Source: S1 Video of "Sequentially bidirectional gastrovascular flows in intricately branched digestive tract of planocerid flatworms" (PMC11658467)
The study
The authors feed live polyclad flatworms, Paraplanocera oligoglena, collected from tidal pools in Taiwan, with dyed clam meat, and film how food passes through the highly branched digestive system. The undyed branches are almost transparent and barely visible by eye.

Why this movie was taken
It is the continuous recording of a worm after feeding on clam meat soaked overnight in methylene blue. Blue marks dyed food inside the digestive tract; there is no fluorescent or genetic marker. The methods say clips show the ventral side, lit against a white background. It is a single panel showing part of the worm; the tract branches from the central pharyngeal region towards the body margin. No clock, scale bar or labels are visible in the two frames supplied. Frame interval and scale are not given. The companion S2 Video is a 2x time-lapse (120 s shown in 60 s); the playback speed of this file is unsure, and many frames are repeats.

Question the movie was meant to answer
Does the dyed food move within the branches after feeding, in what direction or directions, and does the width or staining of the branches change over time?

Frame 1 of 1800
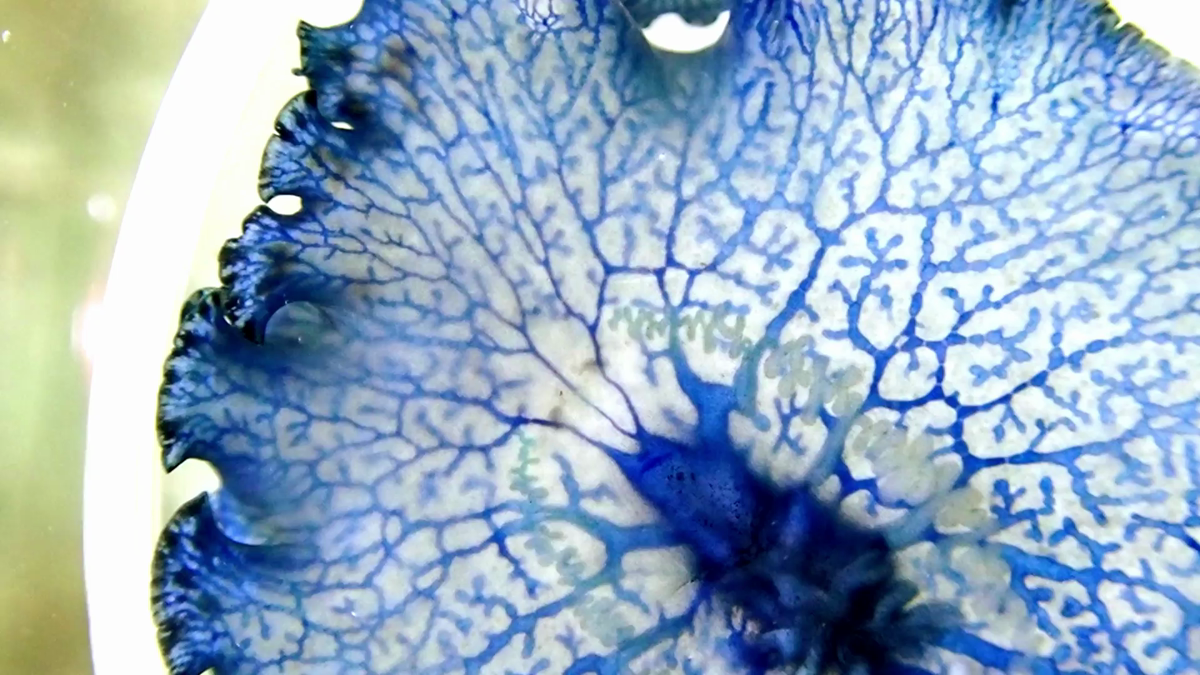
The planocerid gut does the work of both a digestive tract and a circulation. Flatworms have no blood vessels, so a main intestine next to the ruffled pharynx sends out branches that carry food close to every tissue. In polyclads generally, the gut has no anus, and lining cells take up food particles and finish digesting them internally. Muscle around the branches, body-wall contraction and, in some species, cilia can all move the contents. The dyed clam meat makes the otherwise transparent tract visible, so the movie can test whether food flows outward, inward or both ways, and whether branches squeeze and refill.

The worm is already well past swallowing: dye fills the central region, the radiating trunks, many short blind side twigs and the fine branches of the ruffled margin, where folded tissue deepens the stain. Filling is uneven. Some trunks leaving the centre are broad and paler, while others are thin and dark, and several branches look beaded, which could reflect local contraction or simply patchy food. The undyed coils flanking the centre are probably reproductive ducts, outside the gut. One frame cannot show flow, or separate dye in the lumen from dye taken up by lining cells.

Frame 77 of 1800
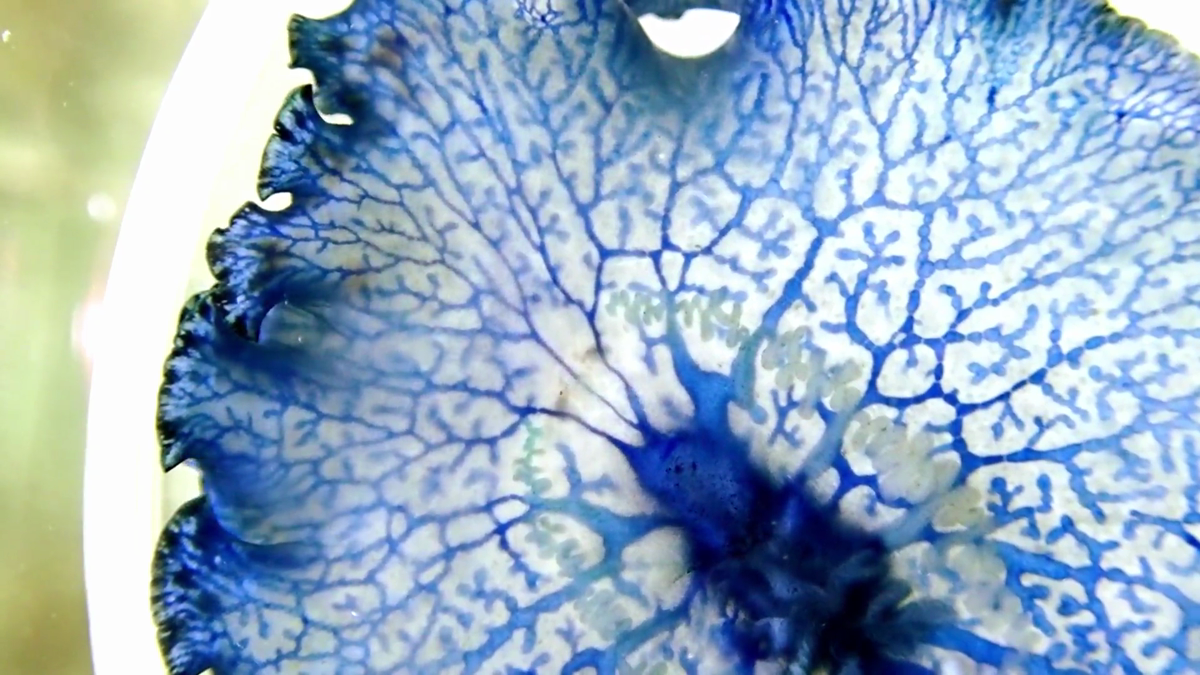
The gut is beginning to move dense food inside its main intestine while the worm's body-wall muscle reshapes the edge. A dark streak first lies along the intestine's forward wall, beside the roots of the thin trunks that face the ruffled margin. Late in the interval it shortens and swings away from that corner into the chamber, so it is a parcel of food and not stain fixed in the wall. At the same time the root of one thin trunk becomes about a third wider and slightly paler, as if dilute contents were entering it, while the lateral trunk beside the pharynx starts to narrow where it leaves the intestine. Local changes in circular muscle tone would explain both, and tilt of the tissue could add to them.

Along the ruffled margin, some lobes spread slightly outward and one notch between neighbouring lobes narrows. The branches beneath shift with the tissue, which may stir their contents. The parcel has not yet left the intestine, so which way food will leave remains open.

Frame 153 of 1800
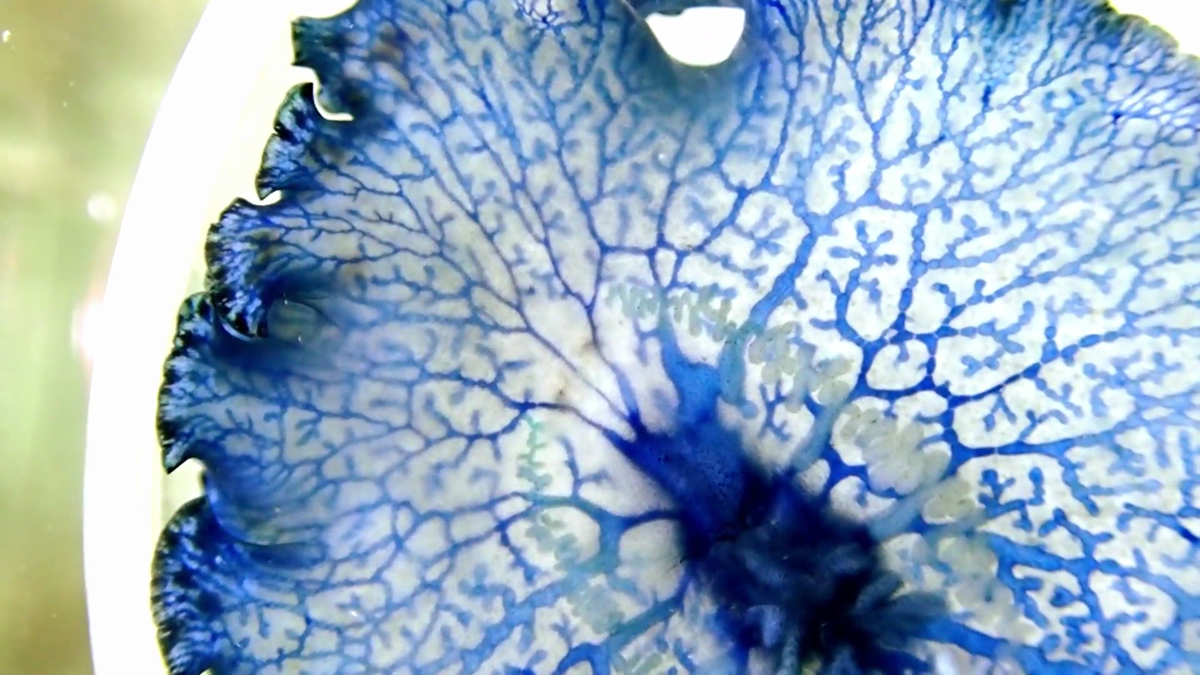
The main intestine carries its dense parcel across the chamber toward the outlet at its forward end. The dark streak leaves the corner beside the thin-trunk roots, curls through the middle of the chamber, and comes to rest at the base of the neck that leads to the forward fork. Meanwhile this neck widens by about a third, so muscle there is probably relaxing ahead of the food.

Other outlets change in the opposite sense. The lateral trunk beside the pharynx, on the ruffled-margin side, closes at its root to a thin, dark tube, and the narrowing then spreads outward toward its fork. That looks like a contraction running away from the centre, which would push contents toward the outer branches. The rounded, speckled end of the intestine draws in to a tapering wedge, as if its wall were pressing on the contents. In support, the broad trunk beyond the fork on the opposite flank becomes wider, while the root of the long thin trunk stays paler and broader than at the start. The body edge changes too little to drive these separate changes, although some tilt near the thick pharynx could contribute.

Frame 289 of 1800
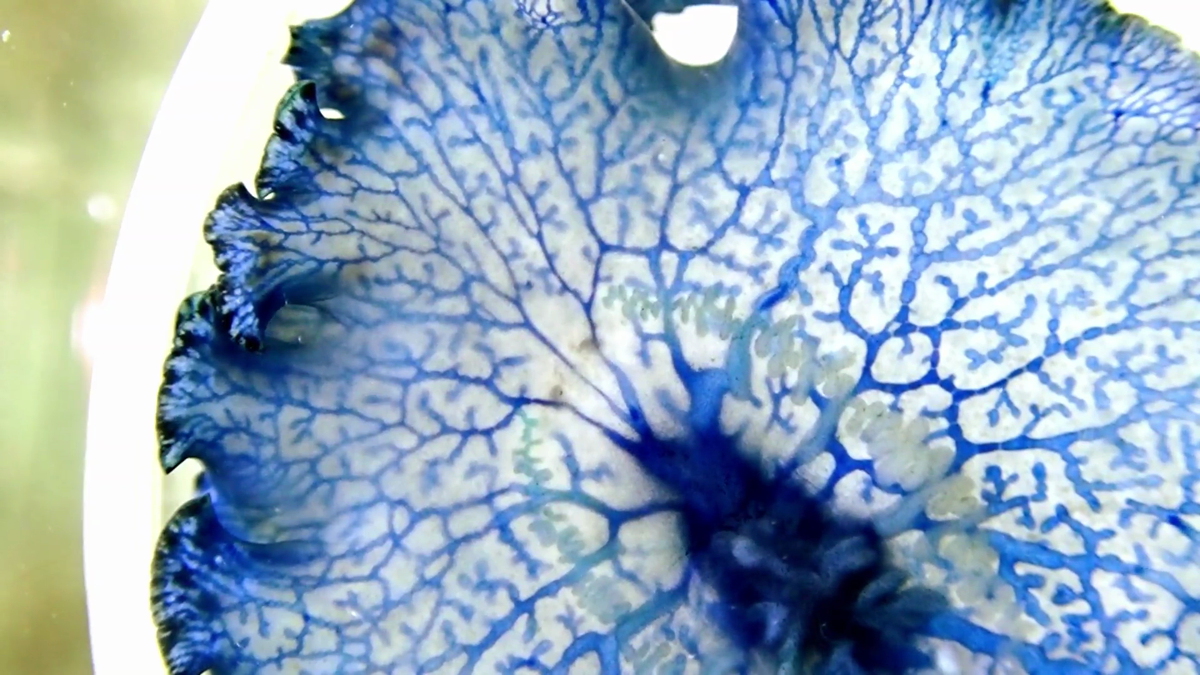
The gut now sends a dense parcel of food outward, the first traceable transport in this recording. The dark spot at the base of the forward neck climbs through it, reaches the fork and turns into the arm on the flank away from the ruffled margin. It fades as it passes beneath the undyed coils, then reappears as a compact streak in the trunk beyond them and creeps a little further out. The trunk is wider than the streak, with paler contents on either side, so this is food moving inside the tube and not a pinch in its wall. The neck stays wide while the parcel goes through, then draws in to a slimmer tube behind it, as expected if circular muscle closes after the food. A smaller dark spot also sits in the widened root of one thin trunk.

The lateral trunk beside the pharynx continues to narrow from its root past its fork, so the contraction there is still spreading outward. Separately, body-wall muscle keeps folding the margin: one lobe curls further and the notch beside it closes. The branches inward of it mostly keep their calibre, so margin folding is unlikely to move the parcel.

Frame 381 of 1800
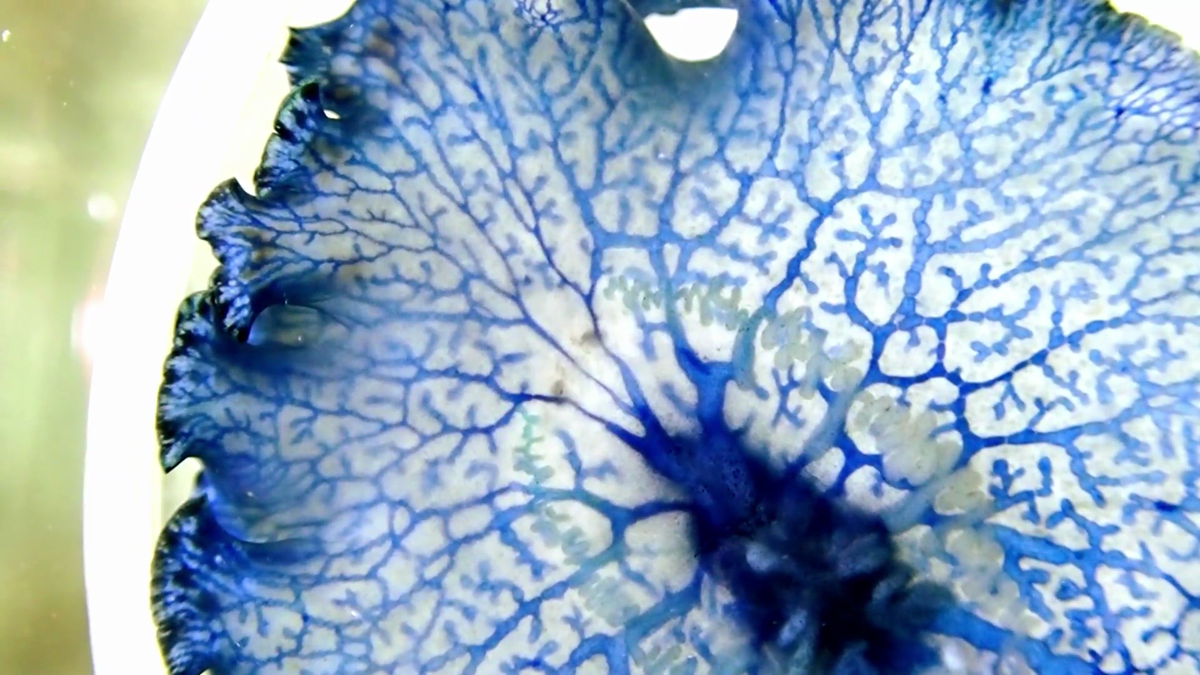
The gut now reverses its dense parcel, carrying it back inward along the same trunk and handing it on to another branch. The dark streak in the trunk on the flank away from the ruffled margin halts, then moves toward the centre and shows as a faint darkening while it passes beneath the undyed coils. A small leading piece reaches the fork first, and the rest follows as a long streak that crosses the fork and ends in the root of the opposite arm. The parcel does not enter the main intestine, so a fork just ahead of it can act as a switch between two branches.

Behind it, the outer trunk becomes narrower and darker, as expected if circular muscle closes behind food and drives it inward. The main intestine's forward end also broadens somewhat, consistent with relaxation. Food sent outward can therefore come back and be exchanged at a junction before reaching the tips, which argues against simple outward pumping.

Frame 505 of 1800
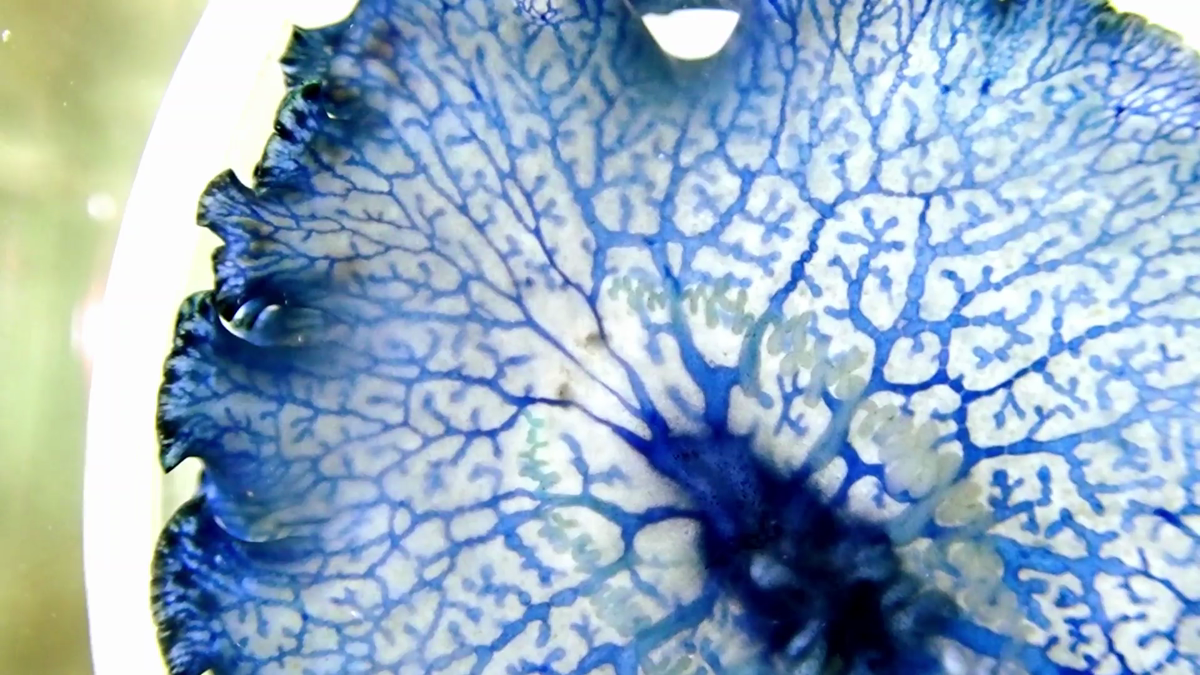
The gut moves the parcel outward again, this time along the arm on the ruffled-margin side, so one portion of food has been shuttled between two branches. A small leading piece is already emerging beyond the undyed coils early in the interval, and by the end it has reached the crosswise link and begun to turn along it. The main body stays at the root of the arm for a while, then slips beneath the coils and comes out just beyond them near the end. The fork behind it becomes evenly and more lightly stained, as expected once dense food has left.

The trunk that returned the parcel does not refill. Beyond the coils it stays narrow through the whole interval and becomes darker and more beaded, so its circular muscle probably holds the squeeze, keeping food from slipping back. The crosswise link and other outer branches look broader and more evenly filled late on, so they may receive displaced contents.

The margin only curls locally, making body-wall movement an unlikely main driver here. A one-way pump, outward or inward, fits poorly; reversible shuttling fits better.

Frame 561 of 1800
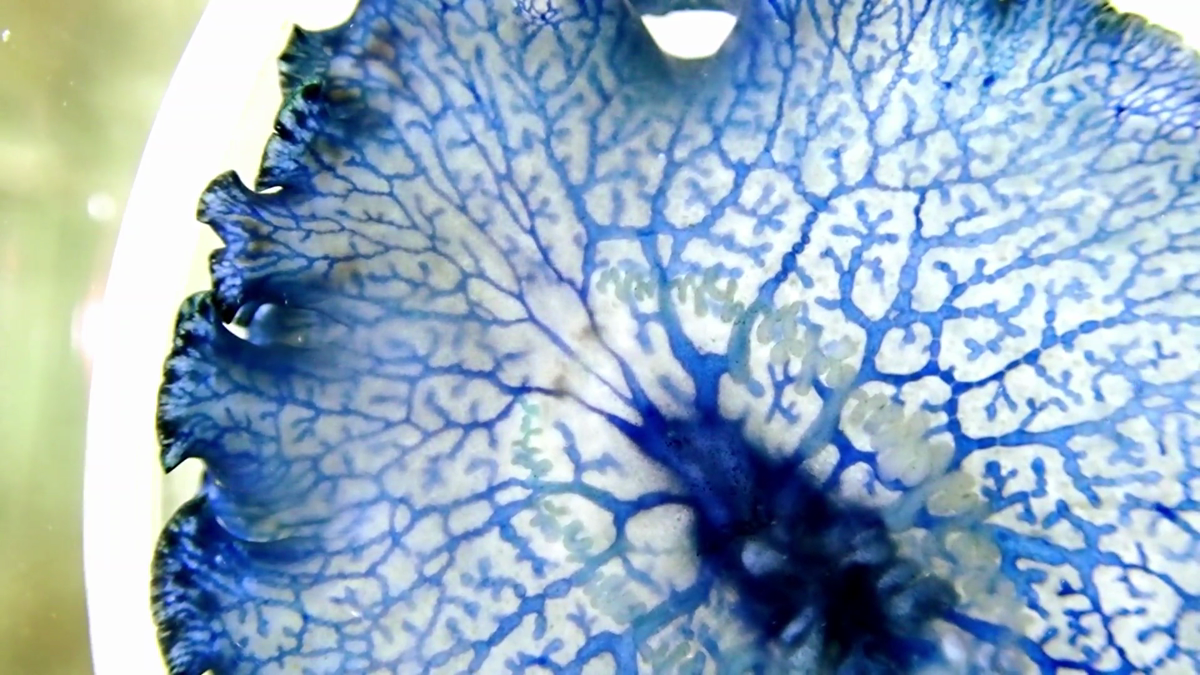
The worm is between obvious transport events, with its gut holding food rather than visibly passing another dense parcel along. The main intestine's forward end becomes slightly broader and more evenly stained, with dark specks showing within it, and the roots of the thin trunks next to it look fuller. Relaxation of the intestine's wall and refilling would explain this, but the whole centre also edges toward the ruffled margin. The undyed coils move with it, so body-wall or internal muscle is probably shifting the tissue, and some of the apparent widening could come from tilt.

The trunk that delivered food inward stays narrow and beaded beyond the coils, so its muscle may hold a squeeze for some time before reopening. Meanwhile, neighbouring branches remain wide and smooth, suggesting that each branch is controlled locally. No dye front moves clearly in either direction, so this interval neither strengthens nor weakens the case for reversible shuttling.

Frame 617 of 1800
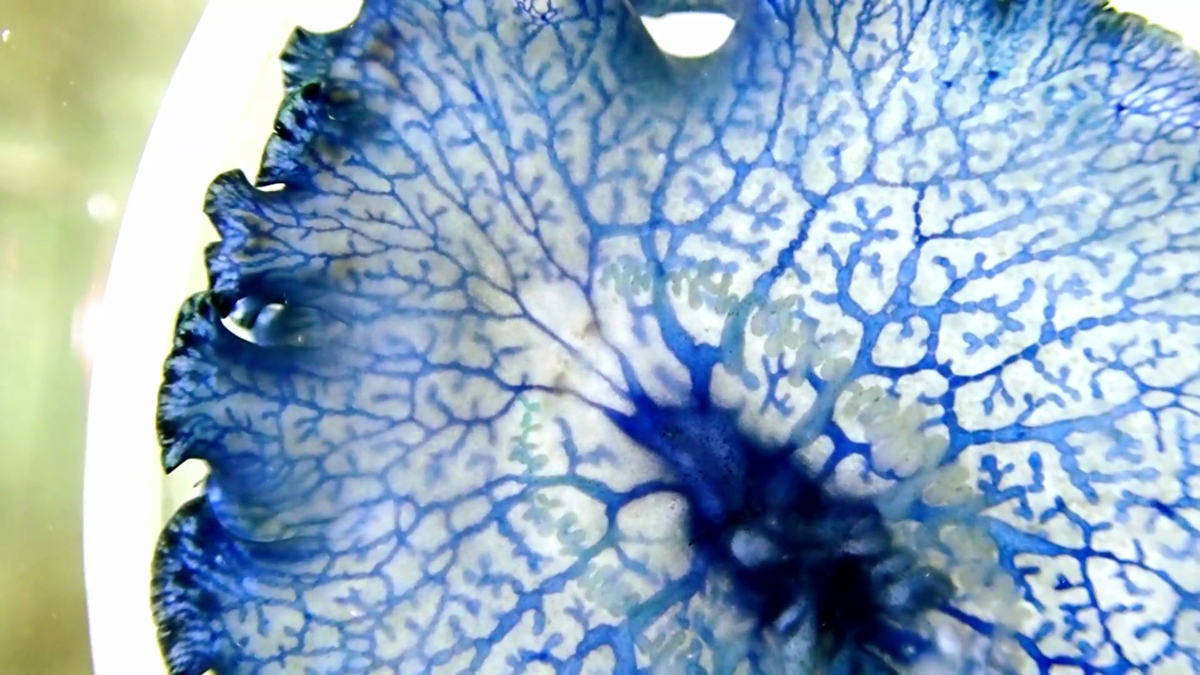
The main intestine stays relaxed and full at its forward end while its outlets change calibre, as if muscle at the branch roots is setting which branches can exchange food with it. The roots of the thin trunks facing the ruffled margin first look thicker and darker, then one draws back to a slender taper as the intestine beside it becomes a broader wedge. The neck of the broad trunk next to them also narrows slightly. Food may therefore be slipping back from these roots into the intestine, but without a traceable streak this is a guess, and slight tilt of the center could exaggerate it.

Farther out, the inward-delivering trunk remains beaded beyond the coils, extending its long squeezed phase. Some branches on the flank away from the ruffled margin look narrower and darker late on, consistent with local contraction. At the margin, body-wall muscle slightly reopens one gap between folds, with little corresponding change in the branches nearby, again pointing to control within the gut wall.

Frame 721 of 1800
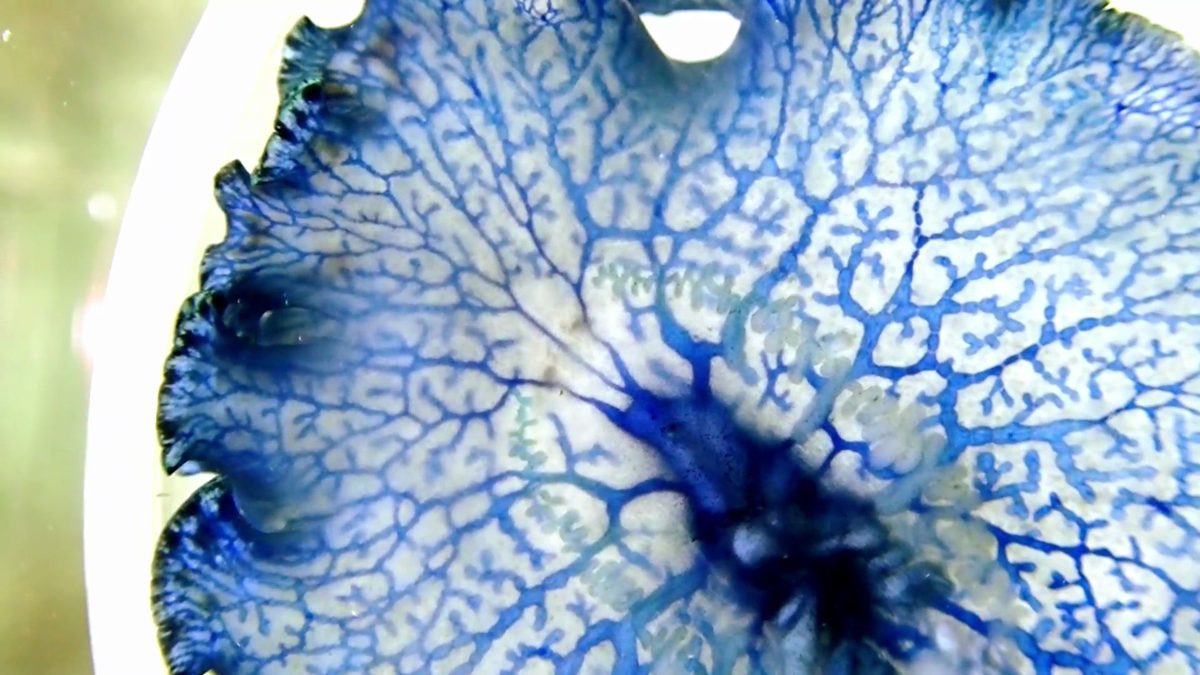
The gut reopens the trunk that earlier delivered food inward, ending its long squeezed phase. Beyond the undyed coils this thin, dark, beaded tube stays constricted for most of the interval, then becomes somewhat wider, smoother and paler near the end. The short neck between the main intestine and the fork does the opposite, drawing in to a slender, dark stalk. Circular muscle therefore probably relaxes in the outer trunk while it tightens at the intestine's outlet, so the trunk is more likely refilling from the fork or outer branches than from the intestine. No dense streak crosses to settle this.

A slender branch farther out on the same flank changes in another way. Its tight beading, at first confined to an outer stretch, spreads inward along the branch toward a small loop. Rings of contraction are therefore creeping toward the centre here while a neighbouring trunk opens, which points to local control.

The body wall acts separately. It closes one gap in the ruffled margin early, then rapidly folds tissue over a larger opening late on, while the thin trunks inward of it barely change calibre. The darkening there is mostly overlapping stained tissue, so it is not evidence of food arriving.

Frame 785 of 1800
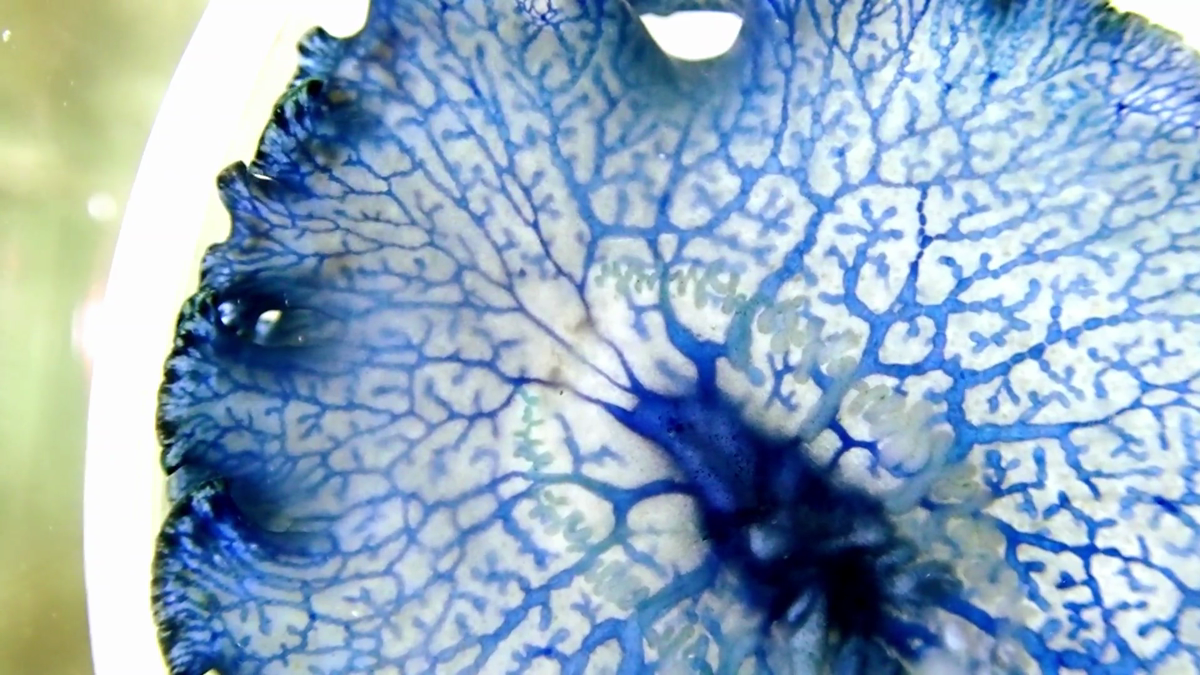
The gut keeps its reopened trunk available for exchange while neighbouring branches stay constricted. The trunk beyond the undyed coils, on the flank away from the ruffled margin, remains smooth and becomes slightly broader, so the muscle relaxation seen at the end of the last interval is sustained. The neck between the intestine and the fork stays slender, so this trunk probably exchanges contents with the opposite arm and the outer network more easily than with the intestine. A short forked outlet beside the intestine stays thin and dark, and the slender branch farther out remains beaded, again favouring local control. No food parcel can be followed across the junctions, so calibre shows where food could pass, not which way it goes.

Body-wall muscle folds the ruffled margin separately. It closes the larger notch early and holds it shut, while another gap appears between folds late on. The branches inward of these folds keep nearly the same calibre and staining, so margin folding still looks like a weak driver of transport in the main trunks.

